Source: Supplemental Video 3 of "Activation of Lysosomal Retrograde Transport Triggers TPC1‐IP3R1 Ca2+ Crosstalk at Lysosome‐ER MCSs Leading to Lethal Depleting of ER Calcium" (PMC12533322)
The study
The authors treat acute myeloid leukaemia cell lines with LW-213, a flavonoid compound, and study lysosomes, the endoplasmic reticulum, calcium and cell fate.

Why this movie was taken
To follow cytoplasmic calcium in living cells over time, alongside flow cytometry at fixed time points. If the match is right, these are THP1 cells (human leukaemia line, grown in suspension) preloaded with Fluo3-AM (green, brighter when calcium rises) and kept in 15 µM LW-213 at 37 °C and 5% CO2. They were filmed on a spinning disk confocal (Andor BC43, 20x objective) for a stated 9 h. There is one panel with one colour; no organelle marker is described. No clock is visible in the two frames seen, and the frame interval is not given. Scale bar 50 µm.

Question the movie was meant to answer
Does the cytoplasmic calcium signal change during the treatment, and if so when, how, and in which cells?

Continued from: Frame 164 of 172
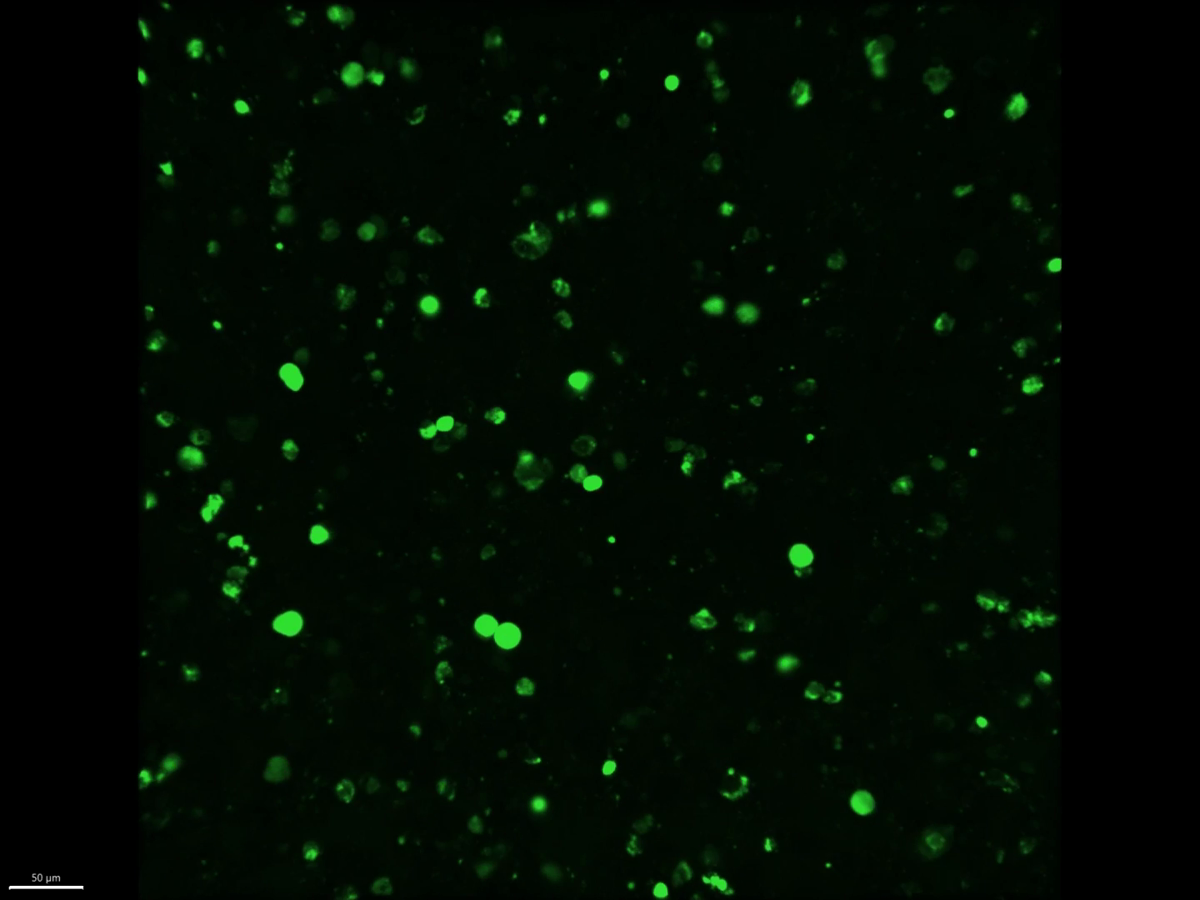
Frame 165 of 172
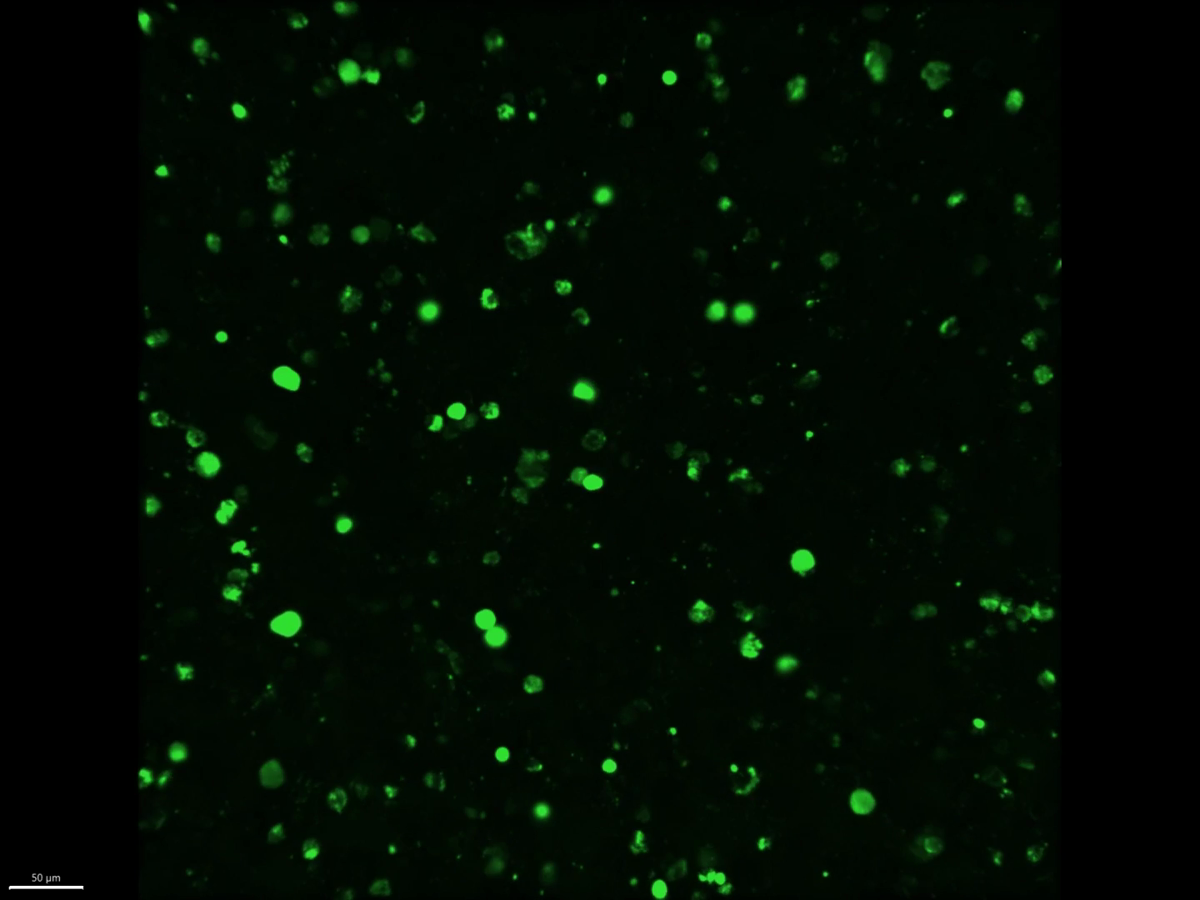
One more cell, near the left edge, is probably slipping into calcium overload at about 8.6 h, if 9 h is spread evenly. It is half-bright and uneven at 164, then round, sharper-edged and filled with stronger Fluo3 signal at 165. If this is the cell I flagged at 160, its rise has been more gradual than the earlier switches, as when influx or store release only slowly outruns the pumps. It also shifts about 10 µm, so turning or refocusing could contribute.

The newer cell of the touching pair looks smaller with a blurred rim while its partner stays sharp. That suggests it is moving out of focus rather than shrinking or losing dye, and strengthens the idea that it drifted in already bright at 159. Two hazy cells right of centre brighten together but stay blurred, so focus may explain them too. A compact body new below the pair probably drifted in.

The first cell stays loaded. Most neighbours are patchy and moderately bright rather than evenly intense.

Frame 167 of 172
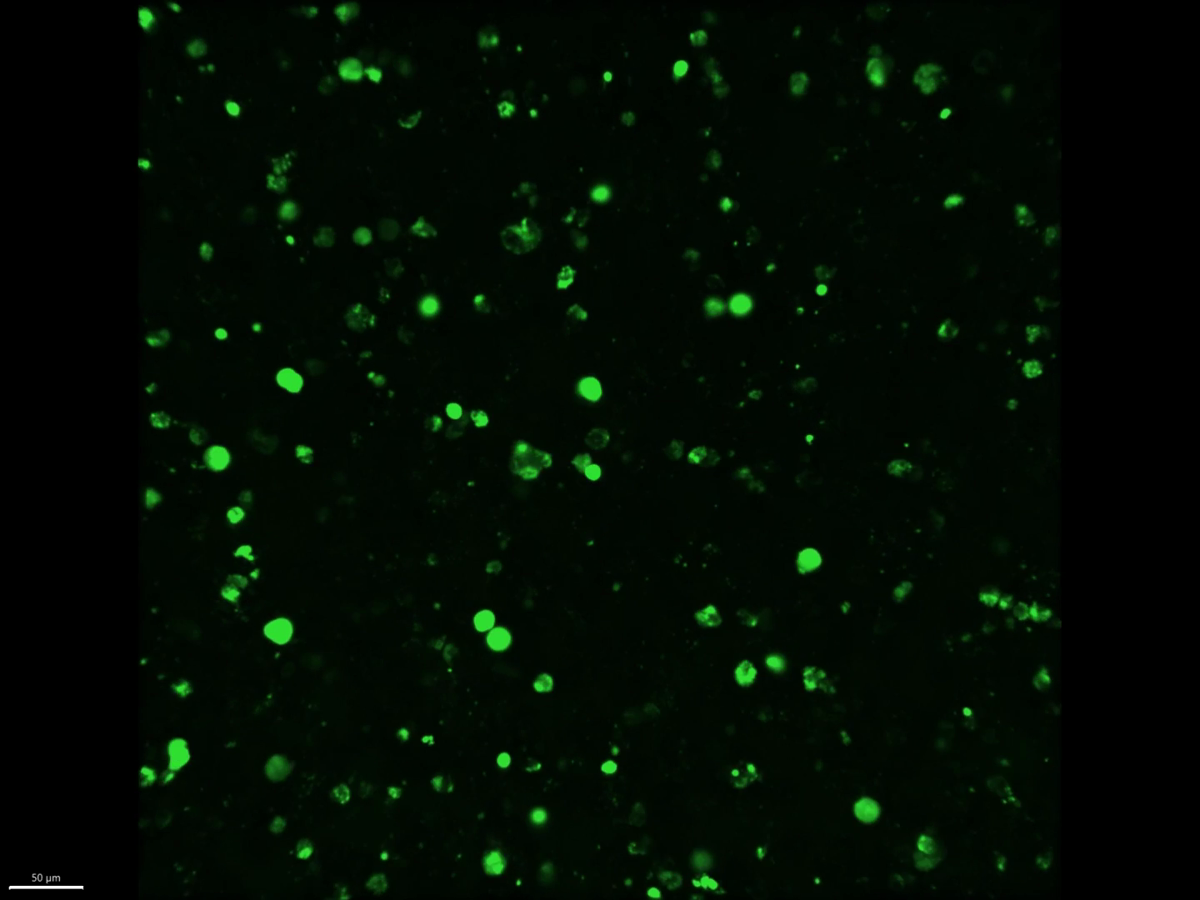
The cell near the left edge completes its slide into calcium overload at about 8.7 h, if 9 h is spread evenly. Its uneven signal at 165 has become uniformly intense across a round body, so influx or store release has probably overwhelmed its pumps, although sharper focus may contribute. Of the two hazy cells right of centre, one is now large, round and intense while the other dims; opposite changes in close neighbours make a shared focus shift unlikely and a calcium rise in the first more plausible. A smaller cell below the left-edge one, nearer the edge, goes from hazy and moderately bright to intense, larger and lobed. It may be a new overload with a bleb, but refocusing or contact with another bright cell could look the same.

The central cell and the newer cell of the touching pair regain full size and sharper outlines, confirming that their earlier blurred rims came from focus rather than shrinkage or dye loss. A compact bright body between the left-edge cell and that pair disappears; rupture or drift could explain it.

Frame 166 appears to repeat 165, hiding the order of events. Most other cells are patchy and moderately bright, without a wave.

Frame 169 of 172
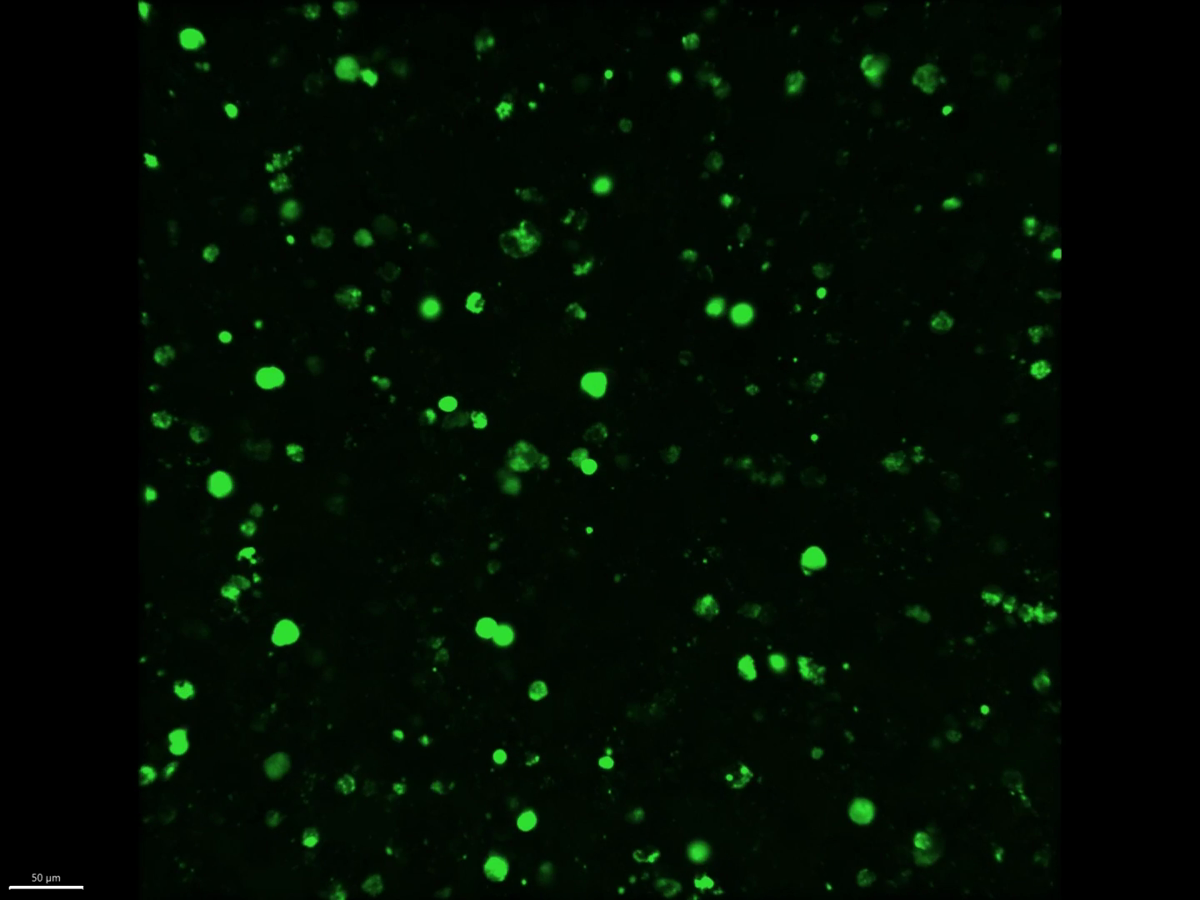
Another cell, near the top left, may have lost control of cytosolic calcium at about 8.8 h, if 9 h is spread evenly. It is dim and hazy at 167, then larger, sharp-edged and uniformly intense at 169. Influx or store release outrunning the pumps would give such a step, but the sharper outline means refocusing of an already loaded cell is about equally plausible.

Established overload persists: the left-edge cell moves roughly 15 µm without dimming, so its membrane still retains dye and the cell is at most loosely attached. The mid-left cell also shifts and turns, keeping its two-lobed form. The newer cell of the touching pair blurs again while its partner stays sharp, as expected from focus drift. At the lower left edge, the lobed cell now shows a waist, leaving bleb or attached neighbour unresolved.

Frame 168 appears to repeat 167, hiding the order of events. Most other cells are patchy and moderately bright, so abrupt overload still strikes cell by cell on top of a broader rise.

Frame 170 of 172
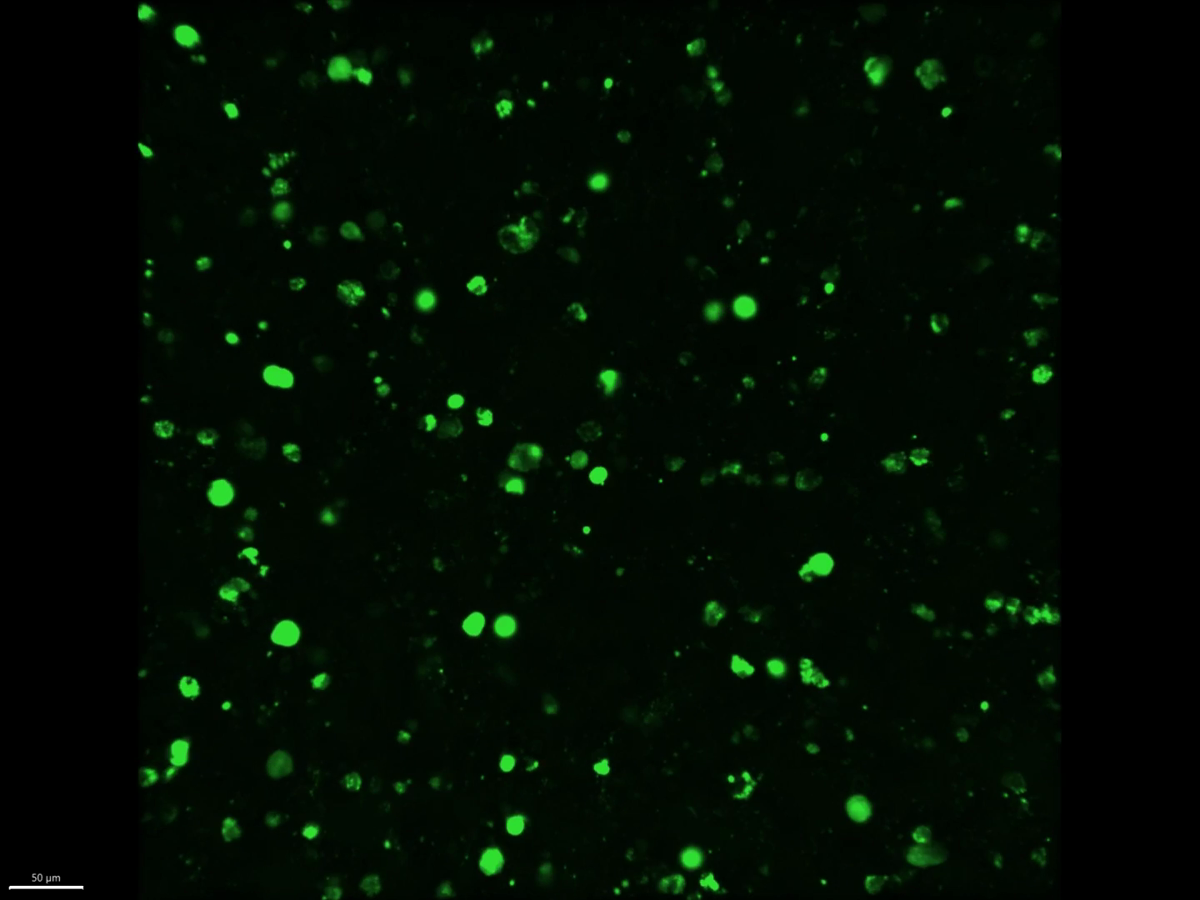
Established calcium overload persists without a clear new recruit at about 8.9 h, if 9 h is spread evenly. The touching pair below and left of centre has now separated completely, and both cells stay intense, so their contact was loose and neither needs the other to hold its calcium high.

The first cell, overloaded for nearly five hours, changes most: the small nub at its edge at 169 becomes a brighter scalloped side lobe at 170, while the body stays uniformly bright. A fragmented, patchy body came up to this cell at 159–160 and has stayed at its edge since, so the lobe is probably that attached fragment or dying cell turning into view, with a bleb of the first cell less likely.

The central cell again shrinks to a bright core with a hazy rim; it recovered from this before, so focus drift remains likelier than dye loss. A hazy bright body reappears near where the compact body had vanished by 167, which favours loss from focus over rupture there. The compact body just right of centre pulls away from its dim neighbour, showing they are separate. Most other cells stay patchy and moderately bright.

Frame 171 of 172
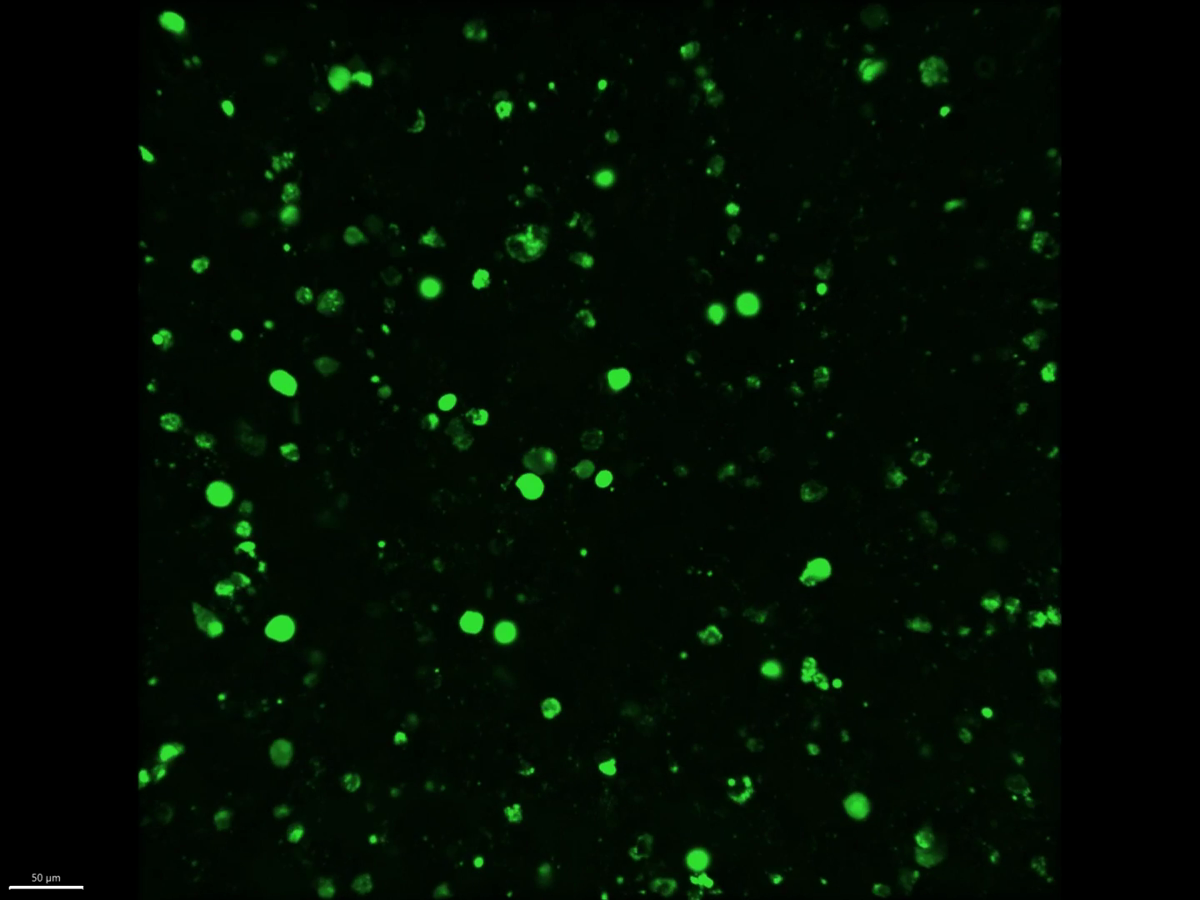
Another cell, left of centre and touching a large patchy neighbour, probably loses calcium control at about 8.95 h, if 9 h is spread evenly. It is hazy at 169, half-bright at 170, then a large, sharp, uniformly intense body with one small point at 171, as expected if influx or store release outruns the pumps over a few minutes. The neighbour stays patchy, so the rise does not spread by contact, although the early haze means a loaded cell moving into focus could look similar.

The central cell regains full size and a crisp outline, supporting focus drift over dye loss. The first cell's attached fragment now lies closer against its still-bright body.

Near the bottom, one large intense cell and a smaller bright body above it are missing, and the bright body between them is replaced by a patchier one. Rupture would release Fluo3 this fast, but several neighbours shift too, so drift is at least as likely. Most other cells stay patchy and moderately bright.

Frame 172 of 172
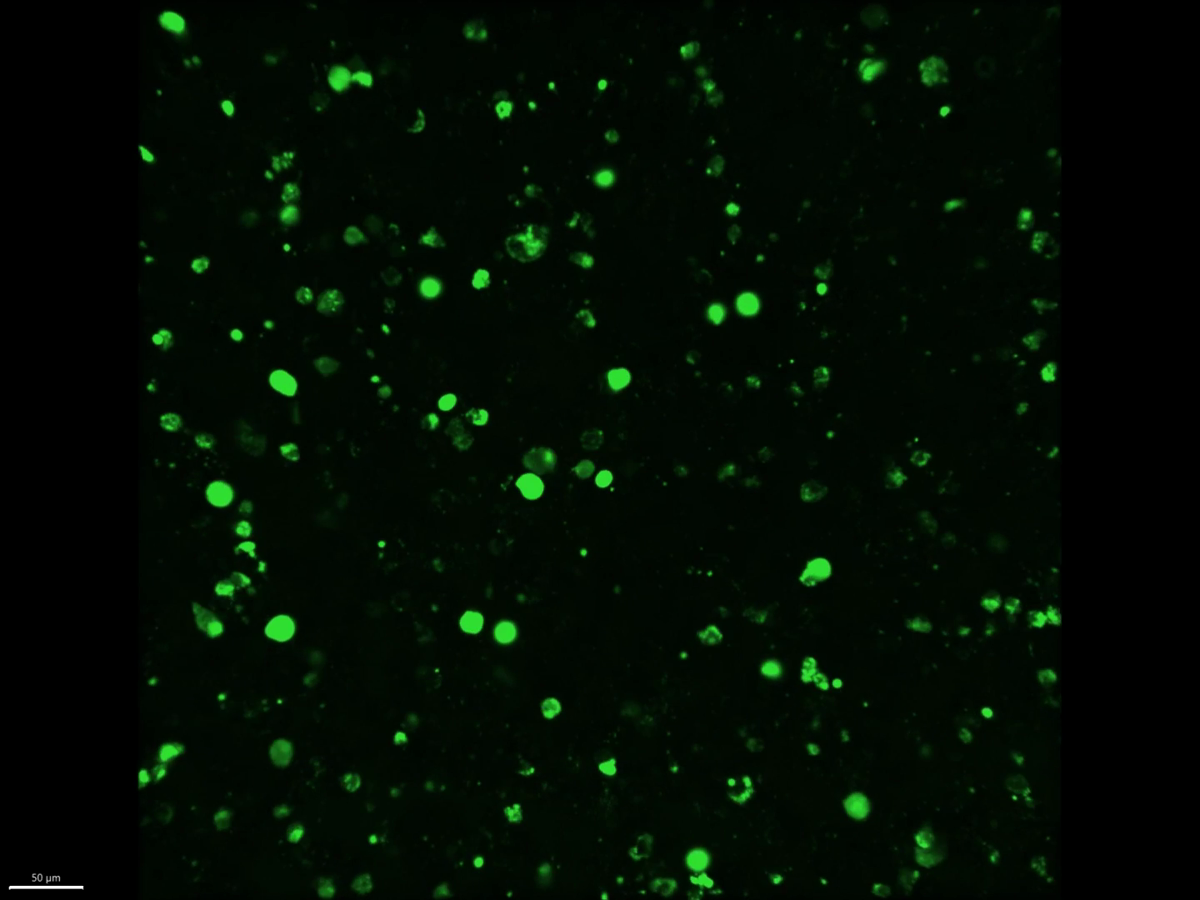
No cell visibly changes calcium state here: frame 172 appears to repeat 171, so it adds no new time point. The cell that had just become intense against its patchy neighbour therefore has no follow-up, and its overload remains probable rather than shown to last.

The movie ends, at a stated 9 h, with a split population. A minority of cells hold very strong, even Fluo3 signal, so they probably have lasting calcium overload behind membranes that still retain dye. About two thirds of visible bodies now pass a brightness that fewer than a tenth reached at the start; most of these are patchy, which could mean a moderate calcium rise, dye trapped around dark compartments, or both. The rest stay dim.

Cytosolic calcium thus appears to rise across much of the population in the second half, without a wave, with abrupt steps in single cells superimposed. That would fit individual cells crossing a threshold as their pumps fail, but drift through focus may account for some. Without a control or organelle marker, neither LW-213 nor a particular calcium source can be assigned.

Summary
Resting cells keep cytosolic calcium low by pumping it out or into stores. In frame 1 most of these probable THP1 cells give weak Fluo3 signal, with one large bright cell and a few small bright bodies. The 172 frames hold 109 distinct images, which over the stated 9 h is one every 5 minutes. Little shared change occurs before about 4 h. At frame 77 (4.0 h) a dim cell right of centre becomes intensely bright between two successive images, enlarges from about 14 to 17.5 µm across and is still bright at the end. Similar switches follow singly at 122 (6.4 h), 137–139 and 148 (7.7 h), then more often. Other cells climb slowly: the lower-left round cell takes hours. Influx or store release probably outruns their pumps, while their membranes still hold dye.

Beneath these switches the population drifts upward. The share of visible bodies above a fixed brightness is 8% at frame 1, 15% at 90, 31% at 134, 52% at 153 and 65% at the end, while the background hardly changes. Cells that can be followed individually brighten by roughly 40–50% over stretches such as 112–145 and 134–156, so arrival of bright cells is not the whole explanation.

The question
Yes, the Fluo3 signal rises, mainly in the second half. It is nearly flat to about 4.5 h, is rising by 5.8 h (frame 112) and climbs steeply from about 7 h. The rise is broad but unsynchronized: many cells become moderately bright and patchy, and a minority become intensely bright, with abrupt onsets best shown at 76–77, 120–122 and 147–148. No wave crosses the field.

Higher cytosolic calcium is the likeliest reading for the large, evenly bright cells, although they reach the top of the displayed range, so their evenness and any partial recovery cannot be judged. Fluo3 is not ratiometric, and cells drift through focus, so dye concentration, dye trapping and arrival of already bright cells remain possible. No identified control is available: a similar single-colour movie in the same supplement (Supplemental Video 4), with no stated condition, also brightens late. The rise therefore cannot be assigned to LW-213 or to one calcium source.

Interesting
1. Overloaded cells persist as dye-retaining bodies. The first remains bright for nearly 5 h (77–172), so calcium overload and membrane rupture may be widely separated. In HeLa cells attacked by a bacterial toxin, by contrast, blebbing and permeabilization followed a sustained calcium rise within 30–60 minutes, and the loss of membrane integrity showed as falling indicator signal [PMC11633230]. I am fairly confident of the retention, less of the calcium level. Propidium iodide and annexin V during filming, with a final ionomycin/EGTA calibration, would test this.

2. Many late cells are patchy, with dark regions inside, including the large upper-middle cell at 165–172. These could be swollen vacuoles or nuclei excluding dye, with Fluo3 trapped around or between them. One patchy cell had a bright spot that came and went from frame 1, so some patchiness predates the rise. Lysosomal and ER markers, a nuclear stain and z-stacks would identify the spaces.

3. Small bright particles increase about fivefold, from roughly 25 at frame 1 to 140 at the end, while the scalloped cell blebs and then disappears at 160 and a fragmented body attaches to the first cell at 159–160. Dying cells may be shedding dye-filled fragments, but settling debris is equally plausible. Transmitted light with annexin V, caspase and death inhibitors, and an untreated control would separate these.

